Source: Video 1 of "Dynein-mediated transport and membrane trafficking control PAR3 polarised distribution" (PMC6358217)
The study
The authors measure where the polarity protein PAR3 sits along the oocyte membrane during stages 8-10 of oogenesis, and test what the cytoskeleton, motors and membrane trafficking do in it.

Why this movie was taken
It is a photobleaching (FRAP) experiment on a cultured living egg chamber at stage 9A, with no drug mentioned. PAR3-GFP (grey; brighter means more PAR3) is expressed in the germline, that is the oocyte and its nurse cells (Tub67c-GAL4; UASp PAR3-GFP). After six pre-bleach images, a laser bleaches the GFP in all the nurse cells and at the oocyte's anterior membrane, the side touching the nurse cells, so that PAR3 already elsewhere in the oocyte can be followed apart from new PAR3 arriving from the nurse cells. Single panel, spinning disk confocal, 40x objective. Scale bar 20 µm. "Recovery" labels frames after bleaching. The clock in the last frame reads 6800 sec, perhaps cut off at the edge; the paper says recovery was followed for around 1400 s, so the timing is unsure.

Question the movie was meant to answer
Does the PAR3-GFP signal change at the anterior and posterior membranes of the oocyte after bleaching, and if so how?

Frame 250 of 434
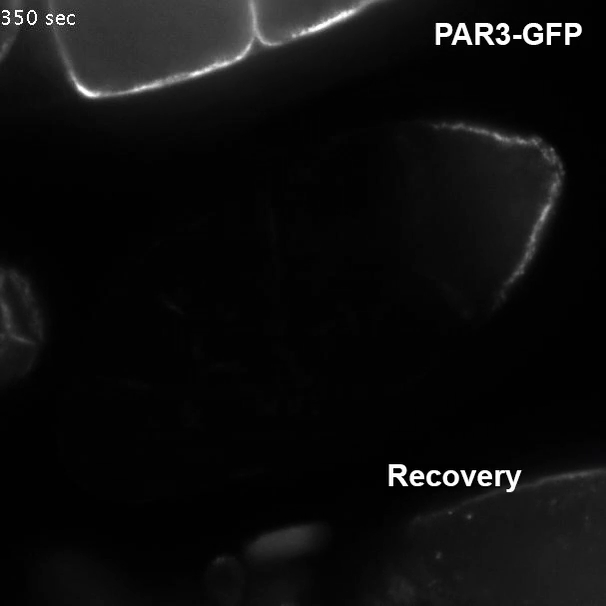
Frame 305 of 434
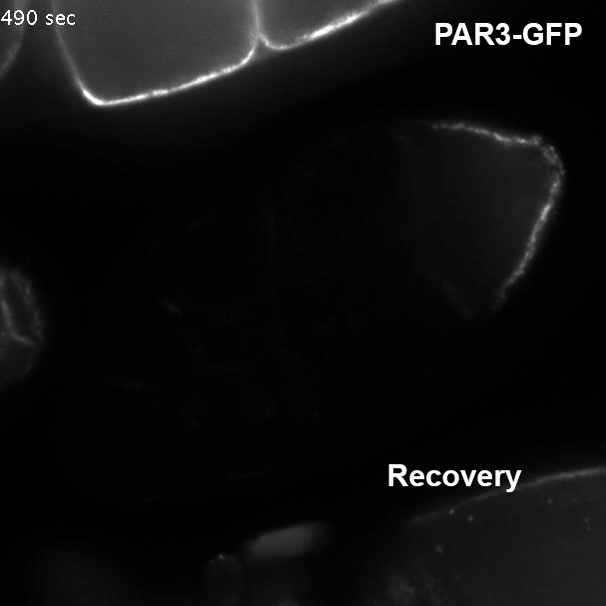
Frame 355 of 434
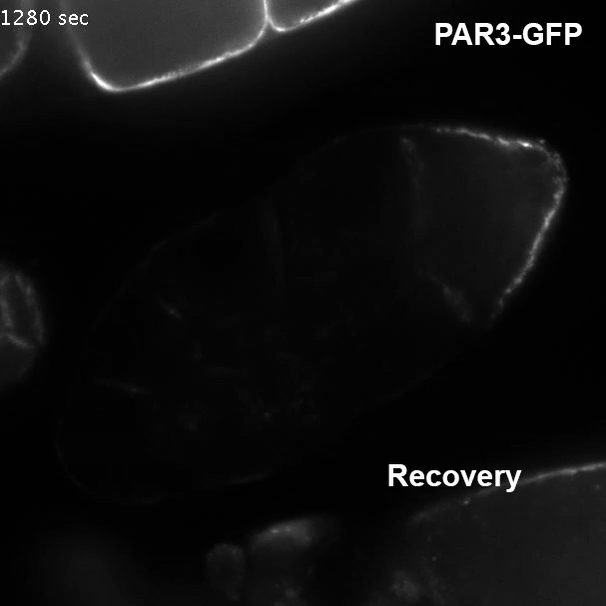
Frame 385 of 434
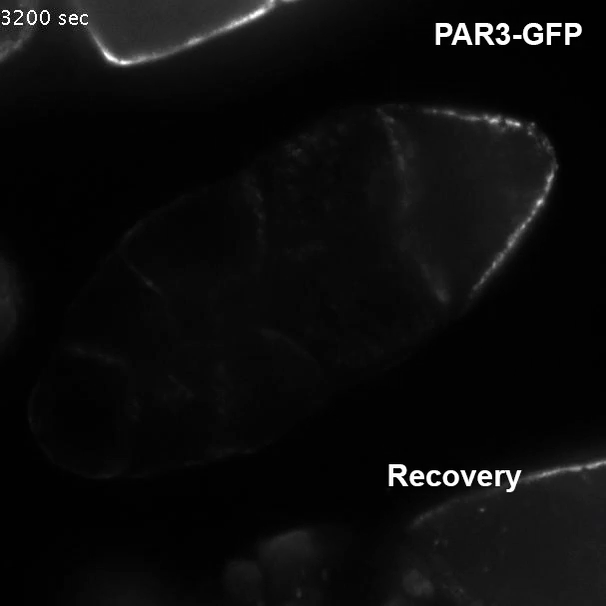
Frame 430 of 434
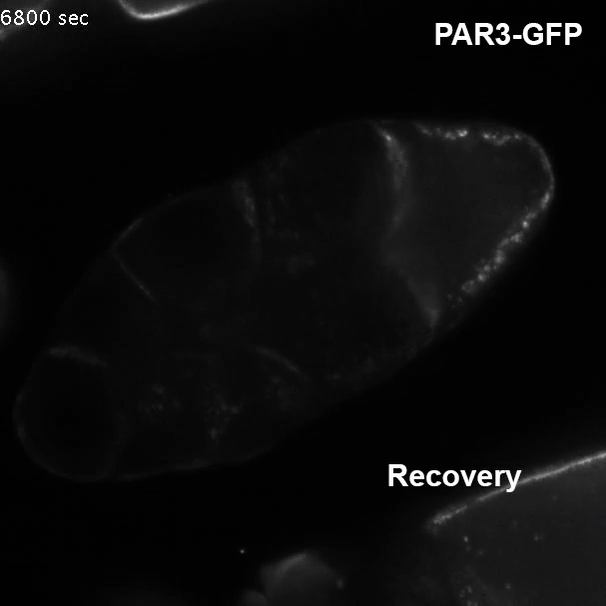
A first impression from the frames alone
Anterior recovery precedes measurable loss from the flanks. Seen: the anterior line is recognisable by 1280 s and keeps gaining to 2600 s, while the flanks hold nearly steady and weaken clearly only from about 4400 s. Inference: the early gain is unlikely to be a simple transfer out of the visible flanks. It could draw on the large cytoplasmic pool, the small pole pool, unseen oocyte cortex above and below the plane, or newly fluorescent nurse-cell protein. Early cytoplasmic supply and late cortical release may be two separate phases.

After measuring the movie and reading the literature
Front refills while egg's sides barely change
In one bleached fly egg chamber, PAR3 returned to the front membrane of the egg cell while the sides dipped slightly and stayed nearly steady and the rear tip dimmed from early on, but brightness also returned in the bleached nurse cells, so the source of the front signal is not settled.

The claim was that PAR3-GFP returns to the bleached anterior membrane before the flanks measurably lose any, so the early gain is not simply moved from the flanks. This rests on one egg chamber in one plane; no other movie could be opened, and the decisive tests (whole-volume imaging, photoconversion) cannot be run here.

The literal order does not hold. The flanks dip 5-9% by 490 s, beginning before the anterior line is detectable at 370-410 s. At 430-495 s the visible loss from flanks plus pole is at least as large as the anterior gain in 8 of 8 measurement settings. Some of this dip is fading, since an unbleached neighbour loses 4-5%, but direct transfer cannot be excluded in that window.

What does hold is the next phase. From 490 to 1160 s the anterior keeps rising while both flanks stay level or brighten, without any correction. The pole behaves differently: it falls 38% by 1400 s by line tracing, and a simple fixed box also shows a fall. Cortical release is therefore early at the pole. The clear late flank fall comes after a change of plane or shape and is weak evidence for a separate second phase.

The source of the anterior signal is unresolved. Pole loss is 21-45% of the anterior gain at 1040-1400 s. Whether all visible cortex can pay for the gain depends on fade correction: at 2000-2600 s it can without correction and cannot with it. Total oocyte fluorescence in the plane rises about 10% by 1400 s and the cytoplasm does not empty, which argues for supply from outside the plane or from nurse cells. All three nurse-cell membranes measured regained signal, but the one nurse-cell membrane lying along the anterior would account for only about 19% of the gain. I favour a mixed supply, at about 55%.

The paper already contains the core point. Fig. 8B, from three oocytes, shows anterior gain outstripping posterior loss, and the text explains it by PAR3 in transit in the cytoplasm. Fig. 8C shows anterior recovery in colcemid with little posterior loss. The paper normally subtracts nurse-cell membrane from the anterior value, which weakens my nurse-cell caveat for its plotted curves. The pole-flank split and the nurse-cell return are what I did not find there. This is an ordinary finding with a modest added detail.

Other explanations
Direct transfer from flanks: possible before about 500 s (early dip large enough; 25%), unlikely as the main source at 490-1160 s (10%) because raw flanks do not fall.
Cytoplasmic pool alone (the paper's stated reason for the mismatch): 20%. For: large, unbleached at the posterior. Against: no depletion; near-anterior cytoplasm rises 10 to 16 while posterior stays 20-21 up to 1400 s.
Nurse-cell supply as the main source: 15%. For: 3 of 3 nurse-cell lines recover. Against: anterior recovers over twice as far; direct membrane share only about 19%; transport through ring canals not observed.
Two separate phases: 10%. Pole loss and a small flank dip are early, and the late flank fall follows a plane change; Fig. 8B shows no lag in posterior loss.
Fading or focus: explains part of the early flank dip and possibly the 2600-3200 s jump. It does not explain the pole's 38% fall, since neighbours fade 7% or so by 1400 s.

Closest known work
PMC6358217 (opened; source): same experiment, same mismatch, same cytoplasm explanation. Left as new: the pole-flank split, the nurse-cell return numbers, and the total in-plane rise, in one movie.
PMC4197659 (opened by keyword): Baz leaves the oocyte posterior and marks anterior and lateral sides; the passages returned contained no photobleaching.
PMC8896832 and PMC6524966: abstracts only; dynein-driven flow from nurse cells, and neuroblast Bazooka cycling. McKinley and Harris 2012 and Doerflinger 2010 were searched but not returned, so a published precedent is not excluded.

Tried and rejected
My first draft said up to 40% of the anterior gain has a nurse-cell match; narrowed to about 19%, since the anterior line holds only one nurse-cell membrane. It also left out that early visible loss covers the early gain; now stated first.
Top neighbour rejected as fade reference (jumps with movement). Lower-right and left neighbours used to 2600 s; they disagree by a few percent, which flips the sign of the flank change at 560-930 s. After 3200 s the correction gives impossible flank gains (1.26 of start) and was dropped. Slopes from only 4 time points not used. One run's printout was cut off, so its last settings are not counted; the pole box was rerun. Manual polylines with local ridge search are a limit. The dim first bleach frame was not used as baseline.

